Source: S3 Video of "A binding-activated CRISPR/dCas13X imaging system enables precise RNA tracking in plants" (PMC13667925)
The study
The authors build a fluorescent reporter for unmodified plant mRNAs. A catalytically inactive RNA-binding protein, dCas13X, is steered to a chosen mRNA by a guide RNA and carries a SunTag array that recruits a GFP-tagged antibody fragment. The fragment carries a degron intended to remove unbound copies. They use it to film FT (FLOWERING LOCUS T) mRNA and test candidate proteins for a role in its movement.

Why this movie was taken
It films the FT mRNA reporter in the grp7 background, a loss-of-function mutant lacking the RNA-binding protein GRP7 (the grp7 mutants are Arabidopsis). Green is the GFP reporter for FT mRNA; blue is PDCB1–BFP, a marker of plasmodesmata, the channels between neighbouring cells. Magenta is not explained for this movie; elsewhere in the paper it is chloroplast autofluorescence. Spinning-disk confocal, single panel. The printed clock runs from 0 to 2 min 55 s over 36 frames, about 5 s apart. No scale bar is given.

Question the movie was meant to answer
In cells lacking GRP7, where is the FT mRNA signal relative to the plasmodesmata marker and cell boundaries, and does its position change over time?

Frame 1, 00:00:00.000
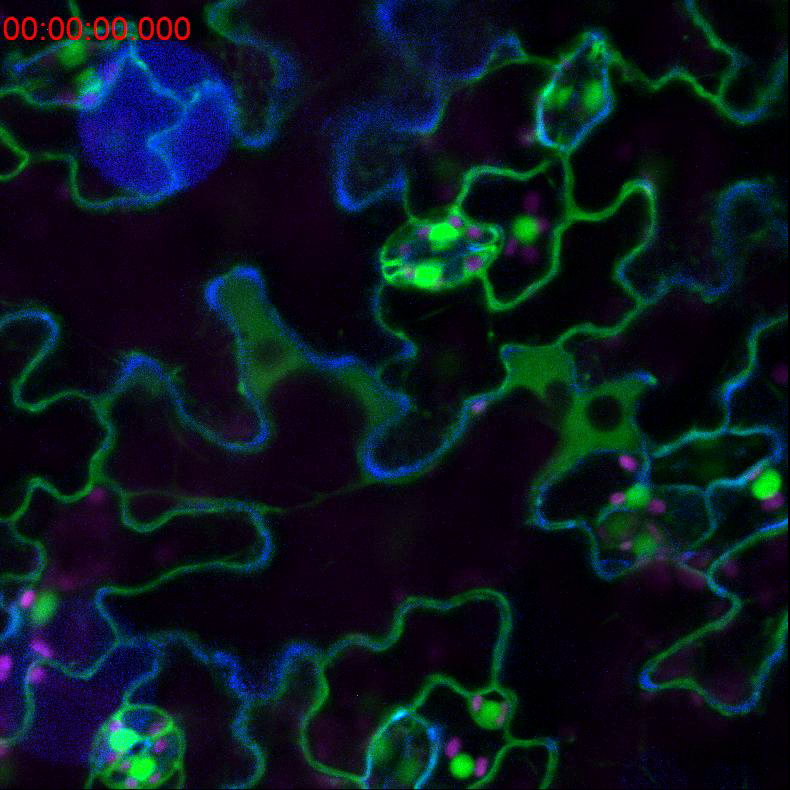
This is Arabidopsis epidermis: interlocking pavement cells, with guard-cell pairs enclosing stomata among them. A large vacuole probably fills most of each pavement cell, pressing the cytoplasm into a thin layer against the wall. Plasmodesmata cross those walls and join neighbouring cytoplasms; PDCB1, known from other work to bind callose at their necks, marks them here. FT mRNA encodes a flowering signal, and both it and FT protein have been reported to move between cells. The reporter reads out FT mRNA only where dCas13X has bound it and gathered the GFP-tagged fragments, provided the degron clears the unbound ones. The test is whether FT mRNA still reaches plasmodesmata without GRP7.

At the start, the reporter is mostly diffuse. It fills compact bodies, probably nuclei, some ringed by chloroplasts, and lines the cell edges as smooth cytoplasmic ribbons. Broad, even patches in some lobes are probably cytoplasm caught en face, one of them around an unlabelled round compartment. A few specks stand out. One lies on a thin strand below a stomatal complex. Two others touch walls around the broad patch: a small focus on a PDCB1-marked lobe wall, and a brighter one at the patch's pointed tip, just beside strong PDCB1–BFP. These could be FT mRNA near plasmodesmata or beads of cytoplasm in a corner. Elsewhere PDCB1–BFP runs in near-continuous stretches, so overlap with the cortical ribbon cannot by itself show FT mRNA at plasmodesmata. The broad, even discs in that channel cut across cell outlines and should not be read as plasmodesmata. Nuclear signal could be guide-bound transcript or surviving unbound fragment.

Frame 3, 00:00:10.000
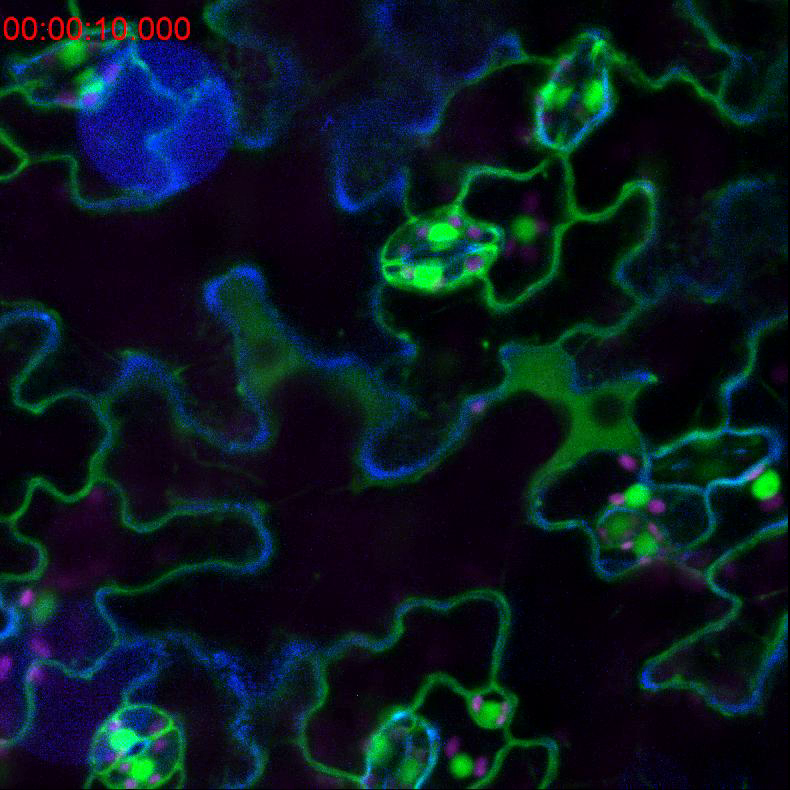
The cytoplasm of these cells keeps rearranging, while most of the FT reporter stays diffuse along the cell edges and in the probable nuclei. In the broad cytoplasmic patch, a small unlabelled pocket beside the round one has gone by 10 s, and the larger one looks smaller and less sharply bounded. These could be vacuolar lobes or vesicles shifting in the cytoplasm, but focus is also drifting: some walls now show PDCB1–BFP as a blurred sheet, and several nuclei change brightness without moving. A thin reporter-bearing strand also comes into view in the pavement cell beside the right-hand stomatal complex.

The speck below the first stomatal complex is brighter and has moved slightly away from the guard cells, mostly in the first 5 s, while nearby walls held still. It is therefore probably a mobile particle in the cytoplasm, perhaps an mRNA-containing granule, though an aggregate of reporter protein would look similar. It lies away from any clear PDCB1 signal.

The two foci at the walls of the broad patch instead stay in place. Staying put suits attachment to the wall or a plasmodesma, but a bead of cytoplasm held in a corner would do the same, so they do not yet show FT mRNA gathering at plasmodesmata.

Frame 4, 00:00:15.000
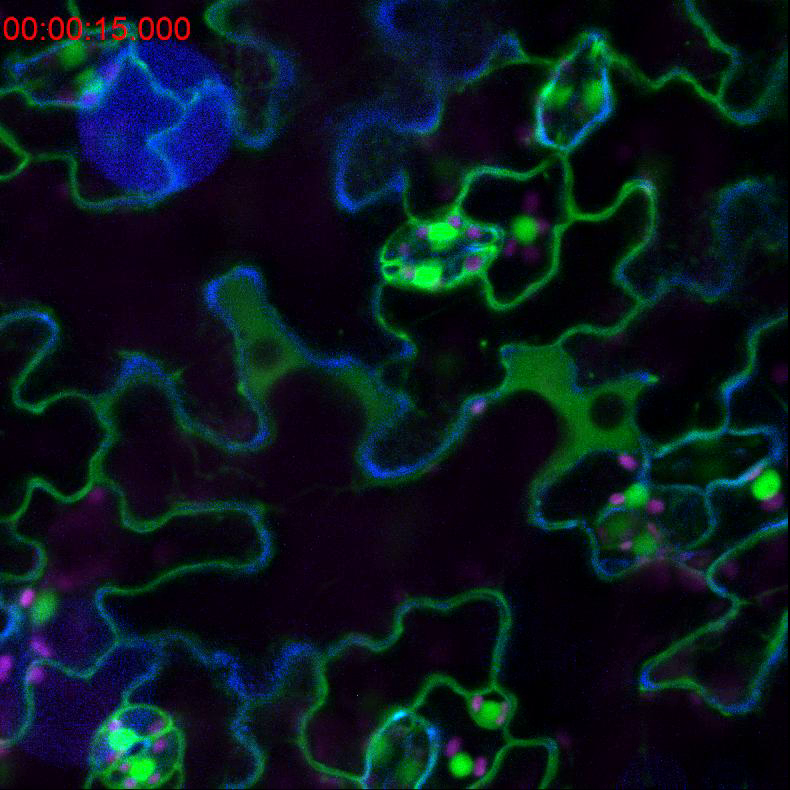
The cells show no clear redistribution of FT reporter over these 5 s; most of the change is the focal plane returning close to where it began. In the broad cytoplasmic patch, the round compartment is again dark and sharply bounded, and a similar one sharpens in another patch nearby, while some walls resolve from blurred PDCB1–BFP sheets into lines. The compartment's apparent shrinkage by 10 s was therefore probably focus rather than remodelling. Both compartments exclude the reporter, as a vacuolar lobe or large vesicle would. The small pocket beside the round one does not come back with the focus, so its loss was probably real.

The speck below the stomatal complex has nearly stopped, shifting only slightly and dimming a little. After its earlier step, this pause would suit a particle that moves intermittently along or with the cytoplasm, but it could equally be briefly held. It remains away from clear PDCB1 signal. The thin strand beside the right-hand stomatal complex now ends in a small bead.

The FT reporter still lines most cell edges as a smooth layer. The small focus on the PDCB1-marked wall by the broad patch and the one at the patch's tip keep their places, two local exceptions rather than a general build-up at plasmodesmata.

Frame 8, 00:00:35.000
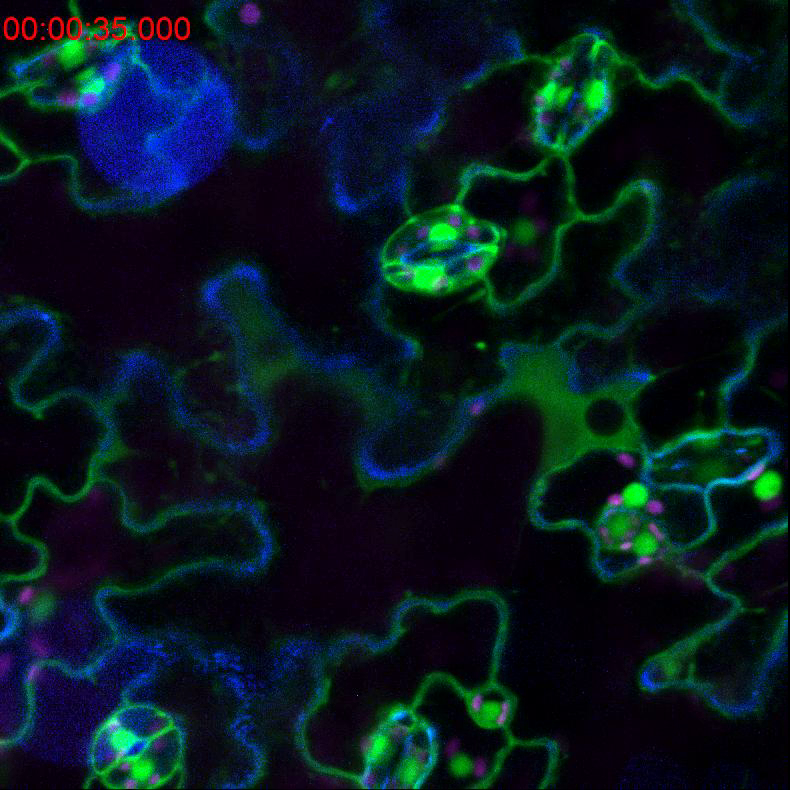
The FT reporter stays largely diffuse in these grp7 cells, while the cytoplasm carrying it is probably being reshaped locally. In the pavement cell beside the right-hand stomatal complex, the short strand keeps a bead at its free end, which sways slightly, then brightens and sits farther out by 35 s. A second, longer strand begins to show from the pointed tip of the broad patch. They look like cytoplasmic strands crossing or skirting the vacuole, which in other plant cells carry streaming, but a focal shift could also bring existing strands into view: some nuclei fade and others brighten in place.

The speck below the first stomatal complex barely moves for 20 s and is brighter again at 35 s. Its earlier step has not continued, so it is probably held or confined, well away from clear PDCB1 signal.

The focus on the PDCB1-marked wall holds its place through 30 s and is blending into the cytoplasmic layer by 35 s. The tip focus stays bright beside strong PDCB1–BFP, exactly where the long strand attaches, so it is probably at least partly the strand's cytoplasmic foot.

Toward the lower left, PDCB1–BFP now resolves into clustered dots, probably groups of plasmodesmata on a wall seen obliquely. The FT reporter shows no matching dots there, though that patch has little reporter signal in focus.

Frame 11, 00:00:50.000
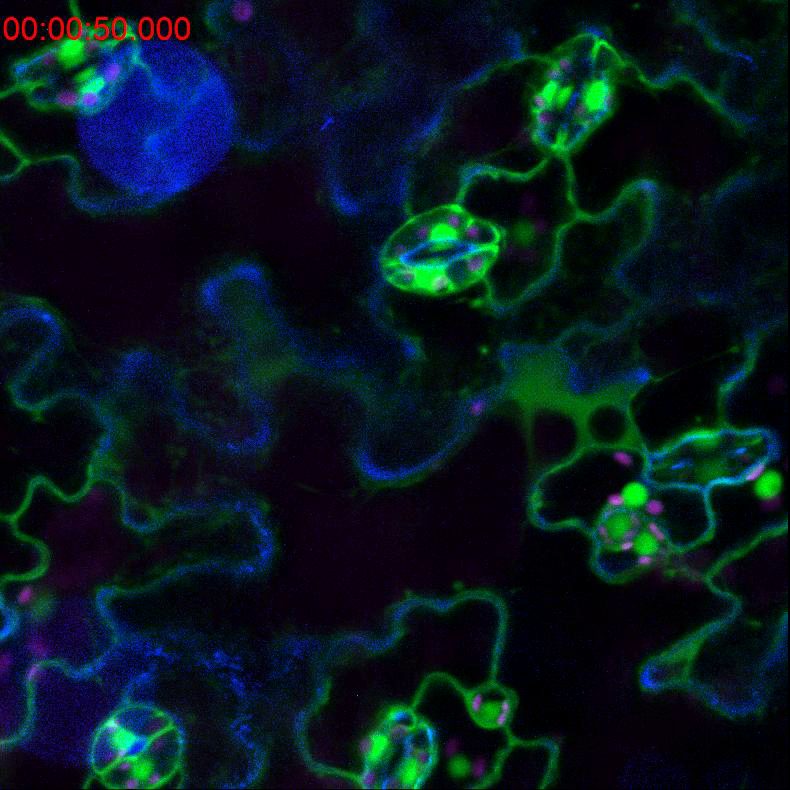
The cytoplasm of the pavement cell with the broad reporter-filled patch is probably being hollowed out by its vacuole. A second reporter-free compartment appears beside the round one by 40 s and deepens through 50 s. The cytoplasm between it and the large vacuole thins to a narrow bridge, resembling a transvacuolar strand. However, dark lobes open in a guard cell of the first stomatal complex, deep-lying chloroplasts and a nucleus fade and several walls blur. The focal plane is therefore drifting, probably toward the outer surface, and could contribute.

In the pavement cell beside the right-hand stomatal complex, the long reporter-bearing strand becomes continuous from the tip of the broad patch. The bright focus at that tip dims over the same 15 s and by 50 s a weaker bead lies a little way along the strand. That would suit cytoplasm or a particle drawn from the wall into the strand, away from the PDCB1-marked patch, but fading with depth could exaggerate it.

The speck below the first stomatal complex drifts only slightly and dims, still fitting confinement. A second body under the guard cells rounds up from an elongated shape. FT reporter remains mostly diffuse, with no convincing accumulation at PDCB1-marked plasmodesmata.

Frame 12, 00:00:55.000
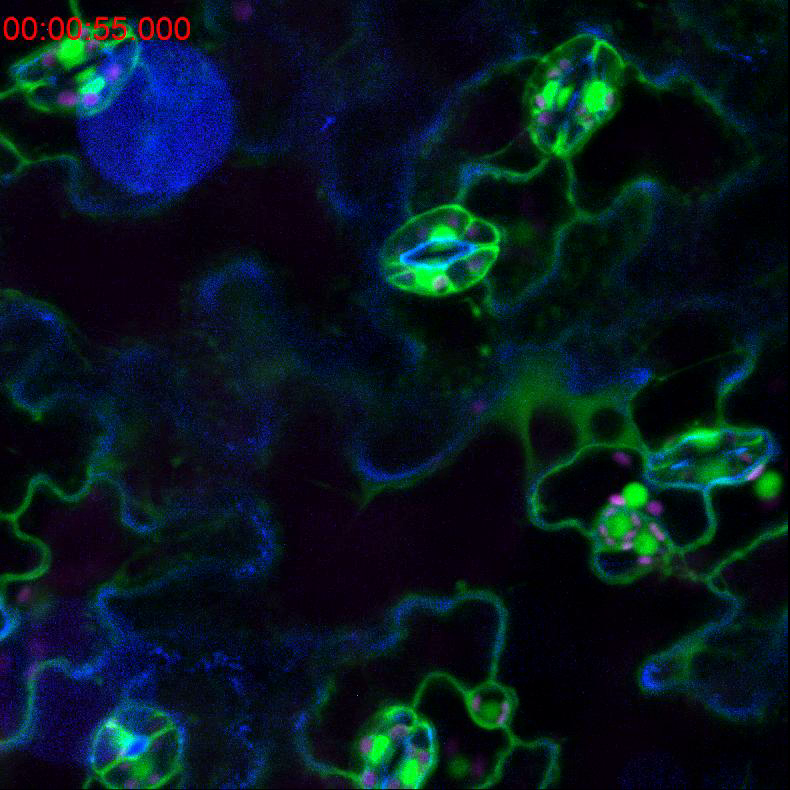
The FT reporter does not visibly relocate over these 5 s; most of the change is probably another focal shift. The broad cytoplasmic patch blurs and the nucleus beside the first stomatal complex fades in place, while the dark lobes in its guard cells sharpen, as vacuoles coming into focus would. The two compartments in the patch persist, but this blur cannot show whether they are still being remodelled.

The speck below that complex holds its position, strengthening the case for confinement. A second reporter-bearing speck, close under the guard cells, becomes more distinct and shifts slightly away from them; it could be a similar granule or a bead of cytoplasm on a strand. Neither coincides with clear PDCB1–BFP signal.

The signal lining the pore is now crisp, but it is probably wall or cuticle autofluorescence: mature guard cells are known to lack functional plasmodesmata, and the pore wall faces air. It should not be counted as plasmodesmata.

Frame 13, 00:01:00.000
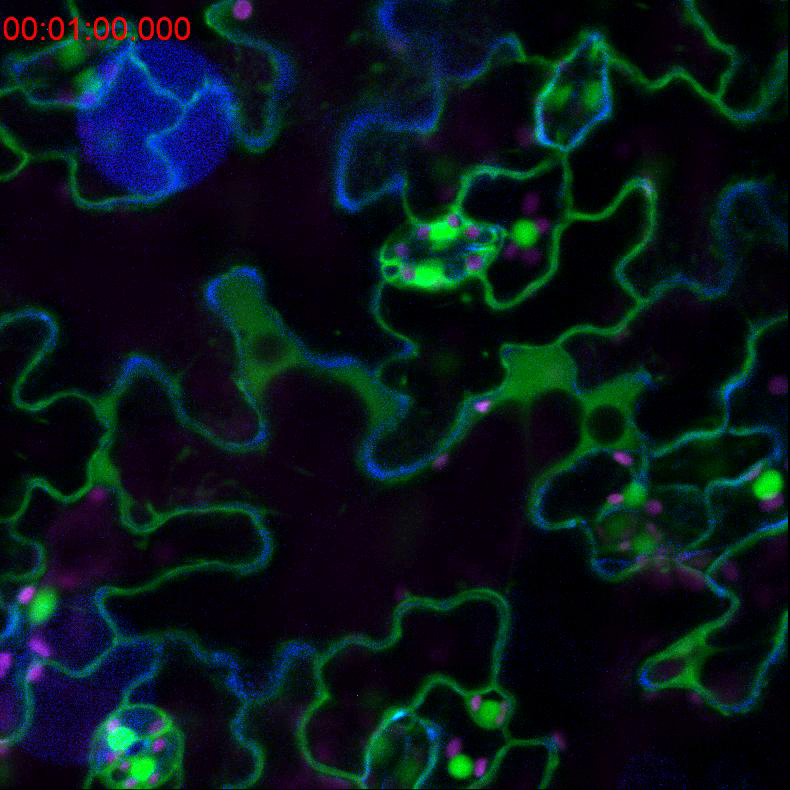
These cells show no sign of moving FT reporter wholesale. The cytoplasm, nuclei and walls change together across the field within 5 s, which means an abrupt focal jump, back to nearly the depth at which filming began. Pavement-cell nuclei appear beside their chloroplasts while others fade in place, and many blurred walls resolve into lines.

At this depth, the reporter forms a smooth, continuous cortical layer, while PDCB1–BFP is uneven, strongest around certain lobes. The reporter does not brighten noticeably at most of those stretches, and the clumpy PDCB1-marked wall at lower left has no matching reporter foci. The bright focus that first sat at the tip of the broad patch has gone even though the focus has come back, so that reporter was not lastingly held beside the PDCB1-marked wall. This argues against strong enrichment at plasmodesmata here, though weak or brief association could be missed.

The return of focus also tests the remodelling. The round compartment persists, and the second now occupies what was solid cytoplasm at the same depth in the first seconds, with a faint bridge crossing what was open vacuole. The vacuole has therefore probably reshaped that cytoplasm.

The main speck below the first stomatal complex dims but holds position, still fitting confinement. A speck nearer the guard cells may be the second one shifted back toward them, or a different particle.

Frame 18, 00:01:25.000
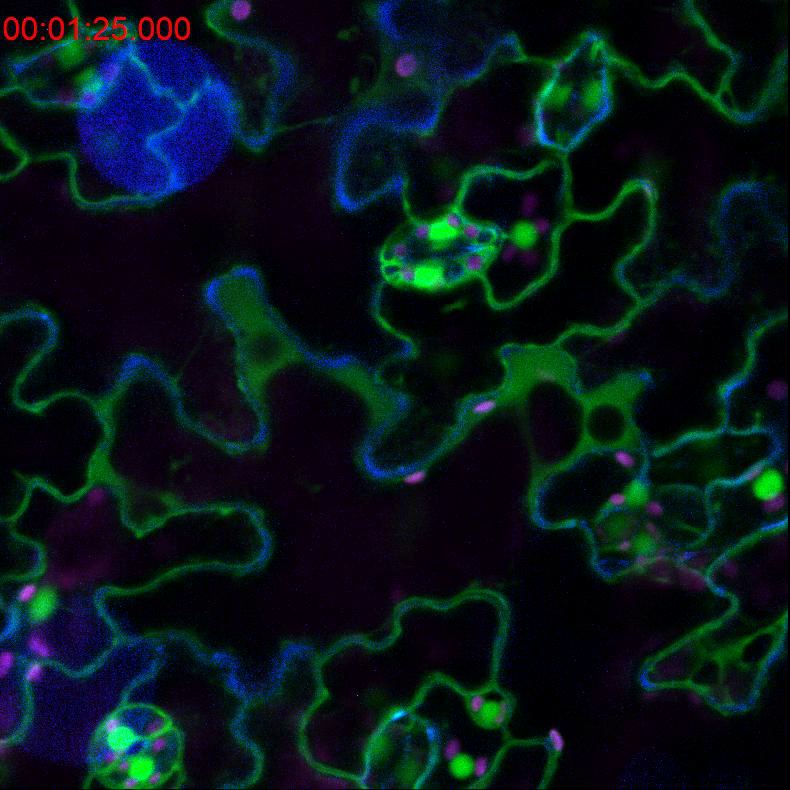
The pavement cells are actively reshaping their cytoplasm, and the FT reporter goes with it. In the lobe at lower right, a compact reporter-filled patch opens around small dark compartments by about 70 s, then spreads into a mesh of strands whose junction shifts away from the lobe's narrow tip, toward its open end, by 85 s. Nearby walls, nuclei and guard cells stay nearly constant, so focus alone is unlikely to explain it. This resembles transvacuolar strands being rearranged, driven in other plant cells by myosin on actin. One chloroplast also slides along a wall, consistent with streaming. In the broad patch, the second compartment stays bounded by a thin cytoplasmic bridge at fairly steady focus.

The main speck below the first stomatal complex holds its place to 75 s. At 80 s a speck of similar brightness lies about a fifth of a guard-cell pair's length farther from the guard cells, close to the wall bordering the broad patch, and it is gone at 85 s. If it is the same particle, it was released after about a minute of confinement. It may have moved toward the cell edge, but nothing shows it entering the wall. A short elongated body now lies nearer the guard cells, but its identity is uncertain.

PDCB1–BFP stays fixed along the walls without matching reporter foci, so the visible redistribution is probably bulk cytoplasmic motion rather than directed FT mRNA delivery to plasmodesmata.

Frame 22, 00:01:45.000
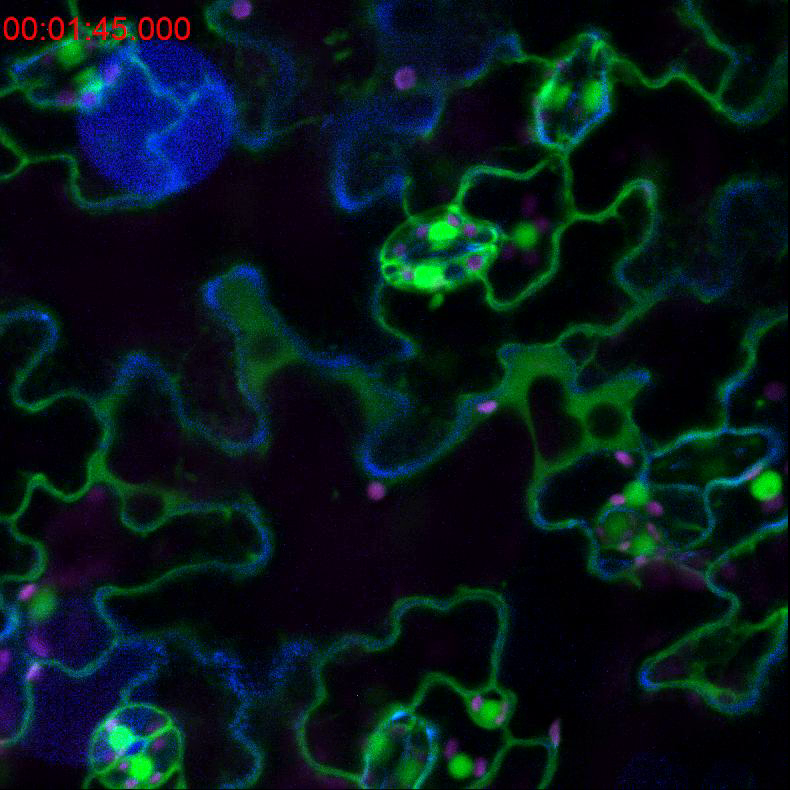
The pavement cells keep redistributing their cytoplasm in different directions, carrying the diffuse FT reporter along. In the lower-right lobe, the mesh becomes a bar with a bead by 90 s and is largely gone by 95 s, with a thicker cord lying along one wall. Over the same period a new round vacuole-like compartment opens in a left-hand patch, while cytoplasm bulges into the larger compartment of the broad patch. These local changes suit strand remodelling, probably actin-myosin driven, though focus shifts slightly at 105 s.

The sliding chloroplast slows, leaves the wall's curve and looks rounder, probably turning face-on. The elongated body under the first stomatal complex moves along the guard-cell side and becomes compact; it could be an organelle, reporter aggregate or granule. Another speck, near the right-hand cells, brightens with little movement.

None sits clearly on PDCB1–BFP. The lower-left wall again resolves into PDCB1-marked dots without matching FT foci, so these cells still show mobile cytoplasm rather than visible plasmodesmal targeting.

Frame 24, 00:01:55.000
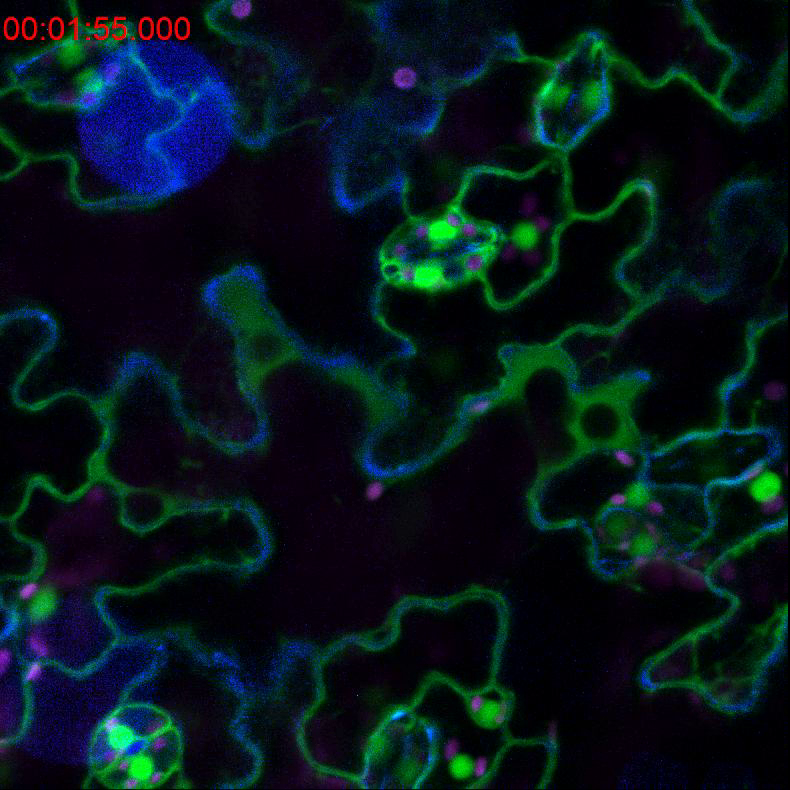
The cytoplasm of these pavement cells continues to shift locally, without delivering clear accumulations of FT reporter to plasmodesmata. In the broad patch, the border between the larger compartment and the main vacuole is still present at 110 s but has largely faded by 115 s, while the round compartment's edge sharpens. In the lower-right lobe, a fuller mesh at 110 s becomes thin crossing strands by 115 s. Strand remodelling probably contributes, but some chloroplasts dim and the PDCB1-marked dots at lower left blur at 115 s, so depth is changing too.

The compact body under the first stomatal complex is gone by 110 s, although the adjacent guard cells stay sharp. It probably moved out of the optical section, and its loss does not show that FT mRNA was released or degraded. The speck near the right-hand cells also fades by 115 s.

Reporter stays strong in nuclei and mostly smooth along cell edges. A slight thickening returns, most clearly at 110 s, on the PDCB1-marked lobe wall that carried a small focus at the start. It is too weak and brief to separate FT mRNA at plasmodesmata from a bead of cytoplasm.

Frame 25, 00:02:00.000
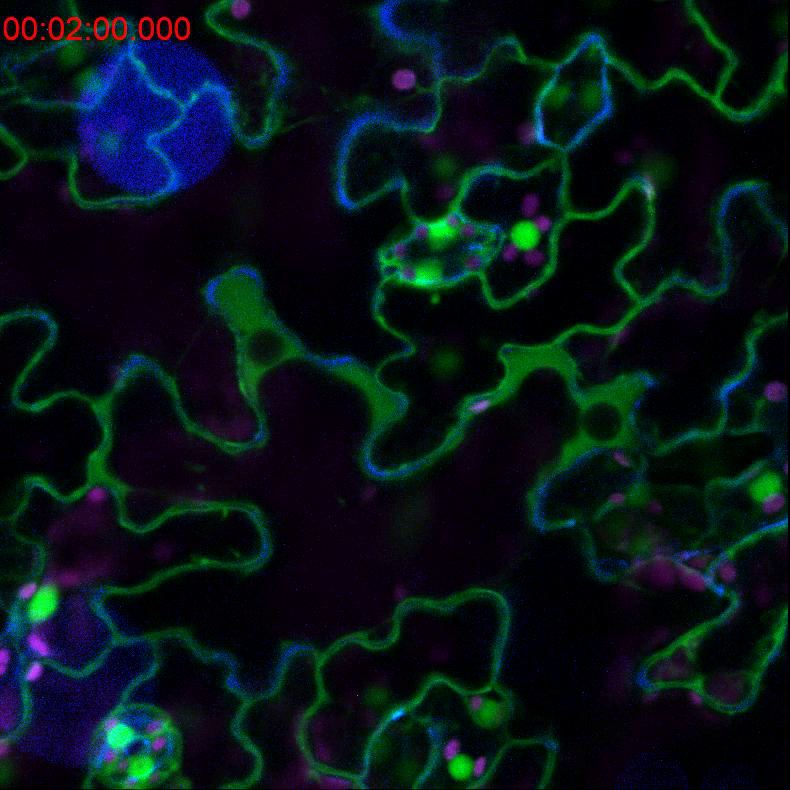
The FT reporter is not visibly redistributing between cells here; a further focal jump, probably deeper, explains most of the change. Blurred pavement-cell walls resolve into lines, the chloroplasts around the nucleus beside the first stomatal complex come up, and the guard cells there lose sharpness within the same 5 s.

The newly sharp walls are informative. Around one lobe above that complex, PDCB1–BFP is strong while the reporter is weak, with no matching foci. Plasmodesmata-rich wall is therefore not enough to concentrate visible FT signal, although reporter levels may differ between cells.

A compact reporter-bearing speck is again visible just below the first stomatal complex, away from clear PDCB1. If it is the earlier body, that body had left the optical section rather than dispersed, but the gap prevents certain identification.

The larger compartment of the broad patch is now fully open to the vacuole, and the lower-right mesh has mostly gone. Strand remodelling may contribute, but this depth change prevents separating the two.

